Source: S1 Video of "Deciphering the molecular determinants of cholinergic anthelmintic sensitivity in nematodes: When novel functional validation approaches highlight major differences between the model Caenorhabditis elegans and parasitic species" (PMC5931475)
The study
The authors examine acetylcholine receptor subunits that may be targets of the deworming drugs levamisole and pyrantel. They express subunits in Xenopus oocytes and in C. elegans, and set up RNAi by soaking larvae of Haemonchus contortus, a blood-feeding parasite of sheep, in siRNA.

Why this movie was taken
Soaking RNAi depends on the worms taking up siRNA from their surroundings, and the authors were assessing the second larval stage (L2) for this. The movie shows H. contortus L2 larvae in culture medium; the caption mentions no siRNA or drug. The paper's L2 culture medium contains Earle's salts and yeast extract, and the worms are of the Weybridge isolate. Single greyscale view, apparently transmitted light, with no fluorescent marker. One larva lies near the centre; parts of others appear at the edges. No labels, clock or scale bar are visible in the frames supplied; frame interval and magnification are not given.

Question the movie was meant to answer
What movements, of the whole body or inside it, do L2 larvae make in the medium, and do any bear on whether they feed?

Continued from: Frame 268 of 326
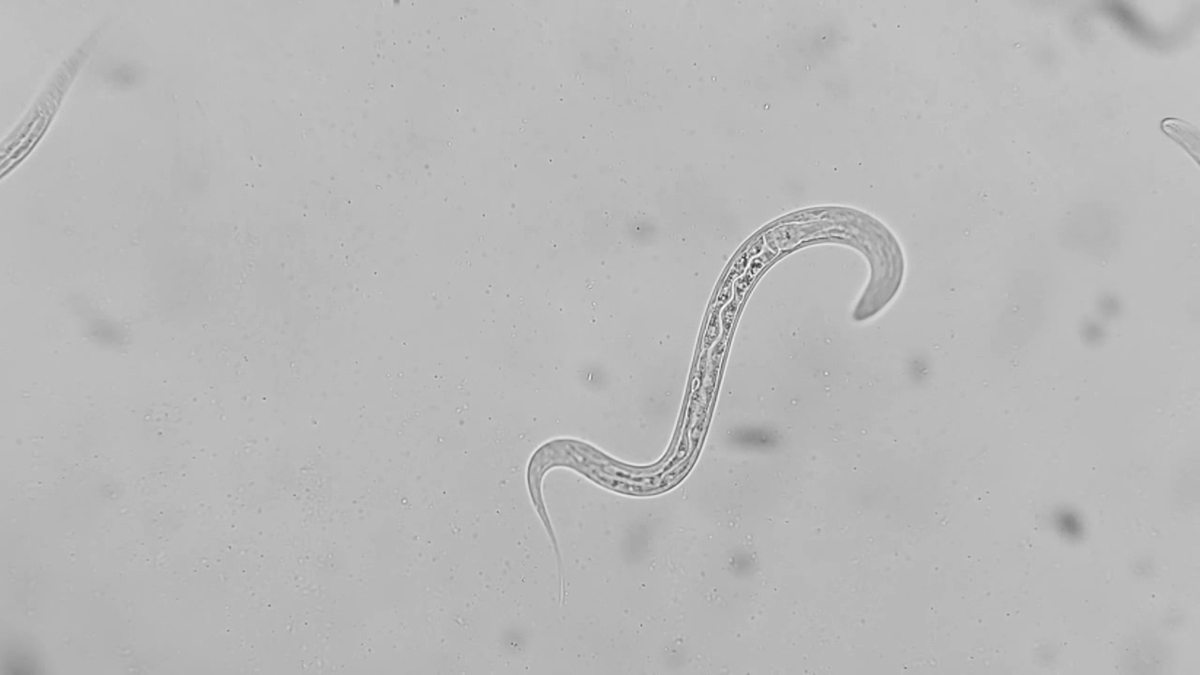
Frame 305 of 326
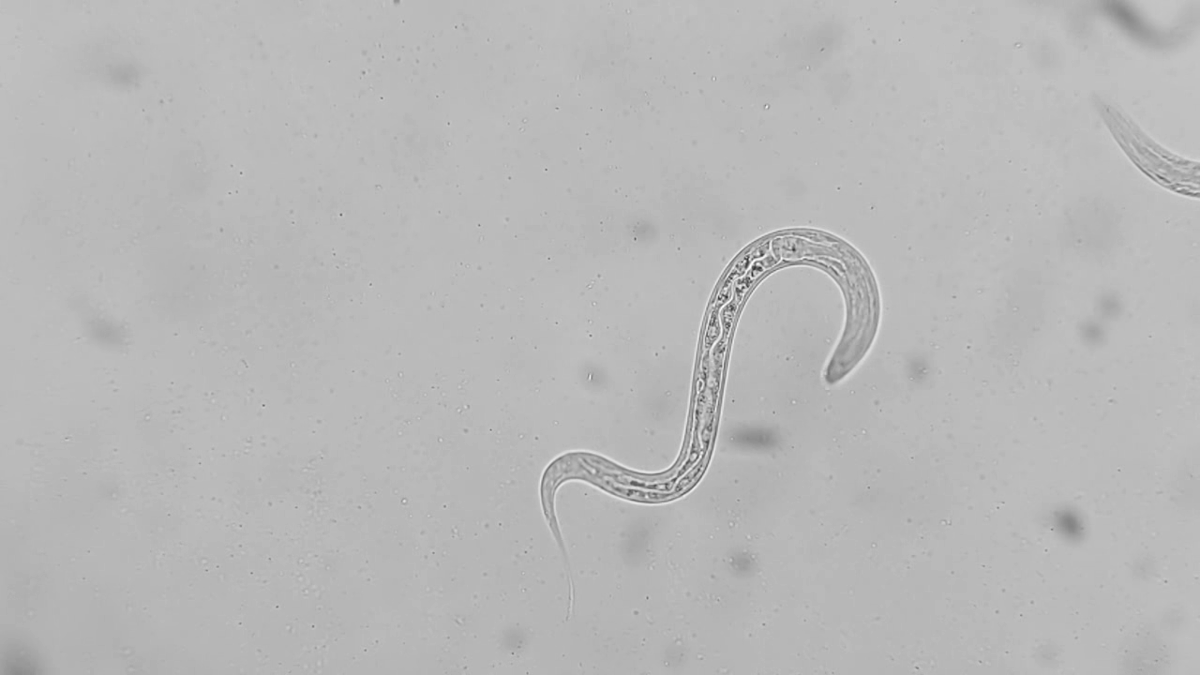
The central larva resumes pumping and repeats small head nods on a deeper neck bend. The bulb valve spreads at about frames 271, 278, 284, 289, 295 and 301 and closes after each, back to about six frames per cycle, so the preceding pause of ten frames was brief.

The tip curls inward, eases, curls again, swings further out, then hooks back by the end, while the arch behind it now carries the terminal bulb and front of the intestine. Inner neck muscle is probably holding the arch as muscle nearer the mouth adjusts the tip, so a steady bend and quicker searching seem to be superimposed. Trunk and tail slip slowly tailward with the S-shape preserved, more likely small reaction to the head or drift than swimming.

The third larva pushes its free end out, angles it one way, then swings it sharply back, the last stroke being the largest. Paired internal lines just behind the tip, probably the mouth tube, further support the head reading. The tail at the far edge leaves, returns briefly and leaves again, consistent with continued swimming.

The pharynx is sharp enough to follow each pump at the valve, yet no contents are seen entering the gut. Clear fluid would leave no visible trace.

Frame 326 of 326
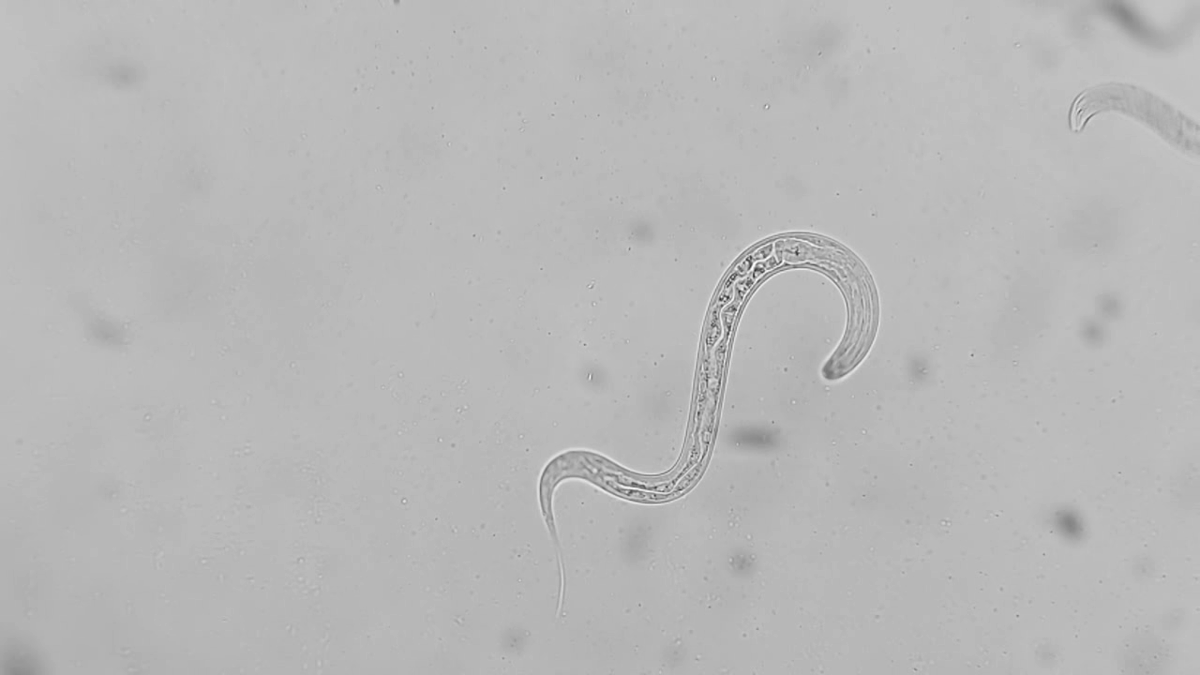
The central larva makes one more head nod on its held neck arch. The tip first swings outward, stays extended briefly, then curls back almost to its starting hook, so inner muscle near the mouth has probably relaxed and shortened again. Trunk and tail barely shift. The tip is darkest while extended, again fitting out-of-plane tilt better than ingested material.

Its bulb pumps throughout the nod, the valve spreading at about frames 307, 312, 317 and 321 before ending compact. Pumping therefore continues whether the head is extended or hooked.

The third larva reverses its head bend. Its free end first swings more upright, then leans toward the central larva. The tip folds over and the new curve spreads back into the neck, fastest midway, as probably expected if opposing muscle takes over first near the mouth.

Across the movie, larvae search, coil and bend vigorously, and the central one repeats the pharyngeal movements used for feeding. It is probably drawing in medium, but swallowed material is not seen, and pumping in the other two larvae cannot be judged.

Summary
L2 larvae bend by shortening body-wall muscle against a pressurised body and cuticle, and feed with a separate muscular pump, the pharynx. The central larva pumped nearly throughout. Its bulb valve spread and closed about 50 times, usually every five to six frames, and the front pharyngeal lumen opened with it or about a frame earlier (clearest in 93–177). The interval was about five frames around 70–126 and seven around 200–242. One pause of ten frames followed frame 261.

The same larva mostly searched with its head while its trunk and tail held an S-shape. Its neck began hooked (frame 1), opened nearly straight (70–107), curved the opposite way (177), reversed more than once (206–246), then hooked into a deep arch (246–326). Several bends began near the mouth and spread along the pharynx, so head and neck muscle are probably controlled separately. It made one whole-body advance (246–250) without a visible travelling bend.

One neighbour bent repeatedly, about every 20 frames, and later appeared only at the edge. A third larva coiled (136–177), opened (192), re-coiled (228–256), then extended its head (257–326).

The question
The movie answers this largely. The larvae search with the head (1–326), swim (8–130) and coil reversibly (136–262). Inside the central larva, the valve and pharyngeal lumen open and close in step while the bulb outline stays steady, so focus or rolling does not explain it. In *C. elegans*, radial muscle opens the lumen, and near-simultaneous contraction of front pharynx and bulb draws in food (PMC4791602). The central L2 is therefore making feeding movements in this medium and is probably taking in fluid, as oral uptake of siRNA would require.

It does not show swallowed material reaching the gut, or any siRNA entering by mouth or cuticle. Pumping could be followed in one larva only; the others moved or blurred too much.

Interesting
1. The central larva pumps while its rear body stays still, and pumping continues through most head bends. In *C. elegans*, pumping ceases at the start of pre-moult lethargus (PMC7239488), so that quiescence is an unlikely cause. Staying put to feed, or a lightly held tail, could explain the posture. I am confident of the pumping and posture, but not the cause. Comparing pump rate with and without bacteria, and adding fluorescent beads or dextran, would test feeding and intake.

2. The central larva shifts headward at 246–250 without a travelling bend, as its tail fades and leaves a speck it had rested beside. An out-of-plane tail stroke, or release of a held tail, could have moved it. The shift is clear; the mechanism is uncertain. Fast imaging at several depths with tracer beads would separate these.

3. The third larva coils, opens and coils again while its ends move separately. This could be normal turning or a response to the medium. I am fairly sure it is reversible, but one animal cannot show the cause. Coiling and pumping could be scored together in many larvae in water, culture medium and low-dose levamisole, since body-wall and pharyngeal muscle may respond differently.

